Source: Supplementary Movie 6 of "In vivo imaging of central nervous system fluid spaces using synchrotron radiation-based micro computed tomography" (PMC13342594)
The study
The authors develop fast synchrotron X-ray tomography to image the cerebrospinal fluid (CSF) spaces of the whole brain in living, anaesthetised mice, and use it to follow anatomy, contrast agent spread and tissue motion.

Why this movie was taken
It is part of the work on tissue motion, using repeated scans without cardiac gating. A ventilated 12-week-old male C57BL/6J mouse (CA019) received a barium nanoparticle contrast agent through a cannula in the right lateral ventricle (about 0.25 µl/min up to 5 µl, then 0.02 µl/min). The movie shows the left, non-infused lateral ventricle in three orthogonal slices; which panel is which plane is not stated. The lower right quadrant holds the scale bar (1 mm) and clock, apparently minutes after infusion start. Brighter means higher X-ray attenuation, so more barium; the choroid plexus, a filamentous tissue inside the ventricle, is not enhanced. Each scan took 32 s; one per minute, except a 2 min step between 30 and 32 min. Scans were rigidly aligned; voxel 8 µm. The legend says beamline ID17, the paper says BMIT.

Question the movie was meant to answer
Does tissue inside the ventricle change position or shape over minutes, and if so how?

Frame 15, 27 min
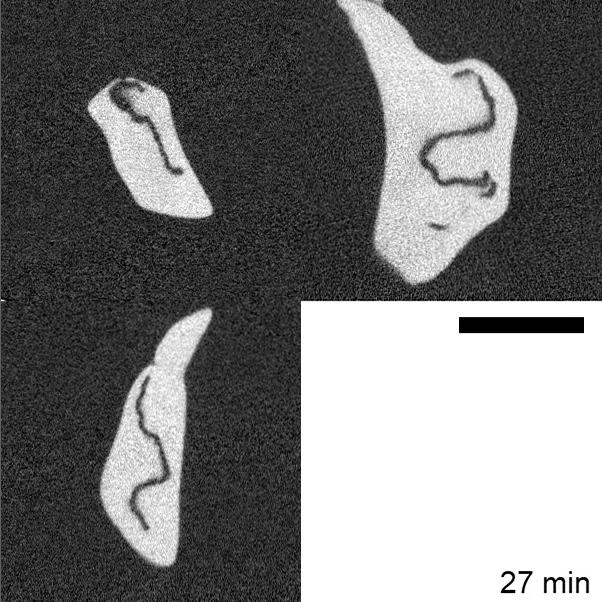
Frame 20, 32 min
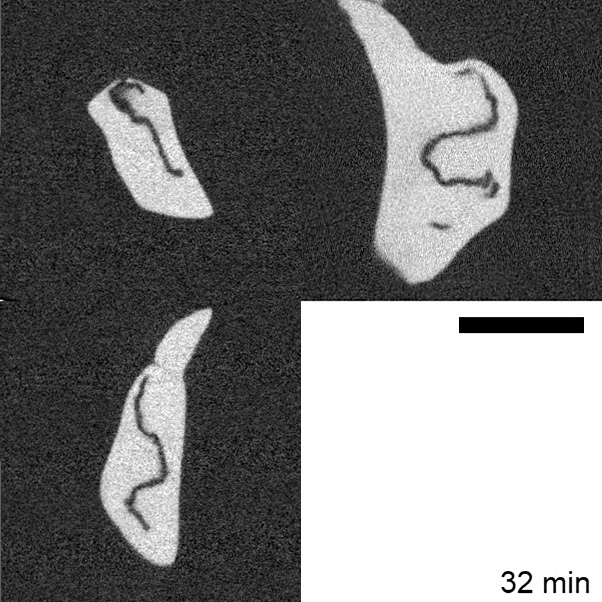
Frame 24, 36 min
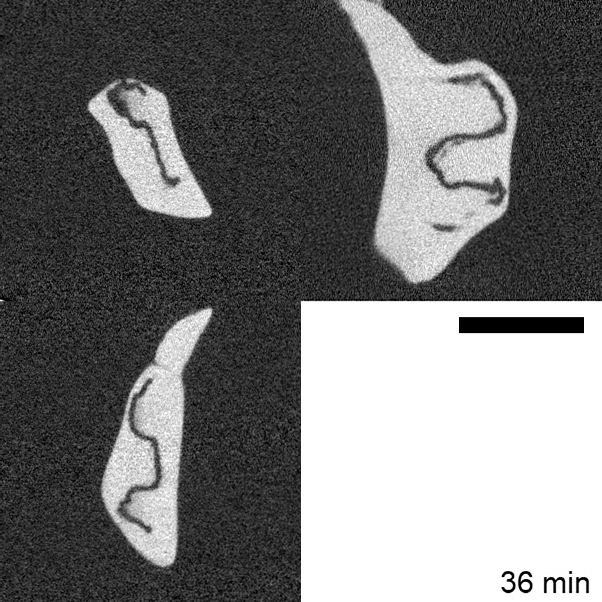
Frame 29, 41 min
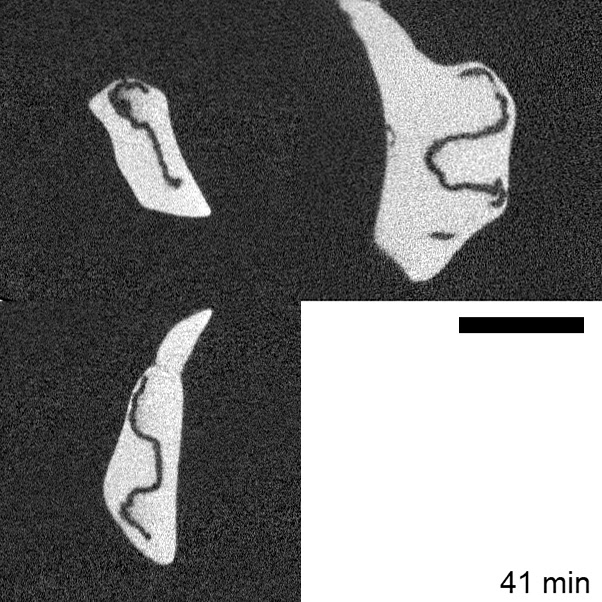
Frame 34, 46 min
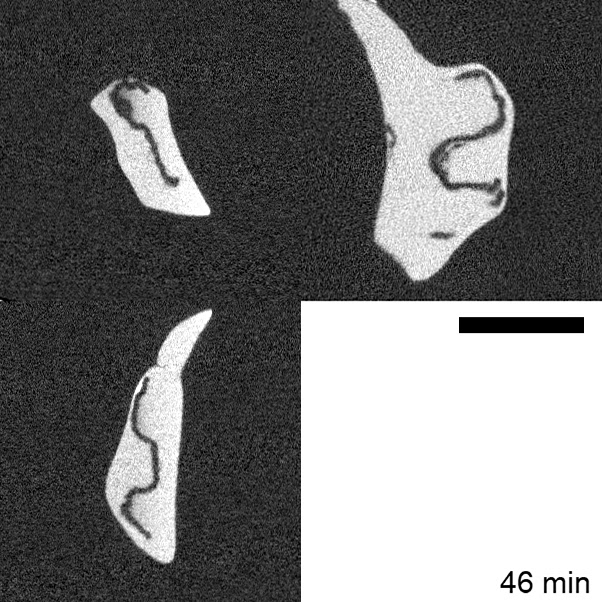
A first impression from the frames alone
The loose end of the plexus snaps away from its wall within about one minute and then recovers over about four minutes. Seen: between 33 and 34 min the upper fold drops about 60-80 µm and the hook lengthens by more than 100 µm, while the upper end in the elongated slice jumps about 55 µm. Recovery is slower and nearly complete by 38 min. The earlier creep was only 15-20 µm per minute, and the rest of the sheet drifts the other way. Inference: fast displacement with slow return could be elastic recoil or snap-through of a buckled sheet, a transient reversal of foraminal flow, or a vascular event. Such an isolated fast event in plexus position is not explained by the background.

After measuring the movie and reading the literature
Plexus edge jumps once as ventricle starts shrinking
Once, in one living anaesthetised mouse, the front-facing end of the choroid plexus moved about 60 µm between two scans a minute apart and drifted back over four minutes, within about three minutes of its fluid chamber, steady for the previous six minutes, starting to shrink; what caused the jump was not tested.

The tests that would settle the cause could not be run: full volumes, flow, vital signs, the opposite plexus and a second animal were not available, and no other movie could test repetition (0 of 3 opened). What follows is one event, in one ventricle of one mouse.

The choroid plexus hangs in the lateral ventricle as a thin sheet. Between the 33 and 34 min scans its upper end moved about 59 µm, the only such step in 34 distinct frame intervals; the next largest horizontal tip move was about 22 µm. It drifted back by 38 min. The sheet bent rather than shifted: the tip went +62 µm while the middle went 19-34 µm the other way. Sampled ventricle walls stayed within about half a pixel, which excludes misalignment.

Two parts of the first description fail. The panels are perpendicular cuts through one point, so the hook 'lengthened' because tissue swung into the slice. Nor did the end leave a wall: about 96 µm of fluid already separated them. A streak at 33 min suggests that motion began during that 32 s scan, but the streak measure is equally high in the earliest frames, when contrast is layered, and the mixture test is weak.

Around the same time the ventricle changed. Lumen area was flat from 24 to 30 min, then fell in all three slices from 31-32.5 min, by 7-17% at 48 min. Fluid attenuation reached a minimum at 33.75 min in all three and then rose, against a steady background. I infer that a free edge was deflected by altered flow at this change; fixed-brain anatomy allows a free front edge.

Several measurements weaken that link. Contraction began one to three minutes before the step. An earlier lumen fall of about 3%, at 20-24 min around the infusion-rate cut, came with no jump. Area loss peaked in the step minute in only one of three slices. Elastic snap-through, a systemic event near the missing 31 min scan, and coincidence all remain open, so I give the flow reading 30%.

The source paper calls plexus motion slow and quantifies 36-38 min only, by these traces the tip's late return. It reports ventricular shrinkage only around death. In what I read of it, and in seven literature searches, I found neither the step nor live contraction beside it. New is the seen step and its timing; the cause is untested.

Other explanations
1. Elastic snap-through or release of a slowly loaded sheet. For: sudden start, slow return, bending about a pivot, narrowing lumen could load it. Against: the tip returned to its earlier position; only the mid-sheet kept a new shape. About 25%; could also be the mechanism within the best explanation. Untested.
2. Animal, ventilator, anaesthetic or staff event near the missing 31 min scan. For: gap 2 min earlier; could drive both contraction and step. Against: sampled walls neither blurred nor jumped. About 25% as root cause; needs the vital-sign log.
3. Misregistration, slice change or spliced frames. Against: walls steady within about 0.5 px, opposite motion within one slice, only 30/31 duplicated. Below 3% for the step; slice entry does explain the hook lengthening.
4. Local vascular engorgement. For: dark area in the slices rises after 33 min. Against: confounded by tissue entering the slices. About 5%.
5. Chance coincidence of step and contraction. For: one event only, and an earlier lumen fall without a step. About 20%.
6. Grey-value turn from beam or flat-field drift only. For: flat fields only at start and end. Against: background steady and the turn is close to the lumen break. About 15%; would not affect the geometry.

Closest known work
PMC13342594 (source, opened) is nearest: same movie, slow plexus shifts at 36-38 min. Left as new: one abrupt step at 33-34 min with return, and its timing near live ventricular contraction.
PMC9659632 (opened in part): fixed mouse brain; plexus unattached in front of the foramen. Same: allows a free edge. Differs: no live motion.
PMC12224956 (listing only, not opened): contrast clearance and diffusion after ventricular administration in mice; from its abstract opening, not plexus motion.
PMC5615451 and PMC3895787 (listings only, not opened): cardiac and respiratory CSF motion in people; fluid motion, not minute-scale tissue motion.
Seven searches listed no report of an abrupt plexus displacement with recovery; the search covers titles and abstracts of open papers only.

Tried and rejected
Misalignment: sampled walls steady. Mask-based wall-shift output of a check was cut off and not used. Duplicate frame as cause: only 30/31. Row-streak search by maximum z-score did not single out 33 min; a row contrast chosen after seeing the streak did, among later frames only. Mixture test weak. Row tracing has false jumps from 39-40 min on. First lumen mask failed at 43 min in the broad slice; a second mask was used and that frame omitted from that fit. Breakpoint fits cover 24-44 min, so they leave out the earlier lumen fall. Movie 2 segmentation switched objects; Movie 1 similarity collapses in brain and ventricle alike during terminal breaths.

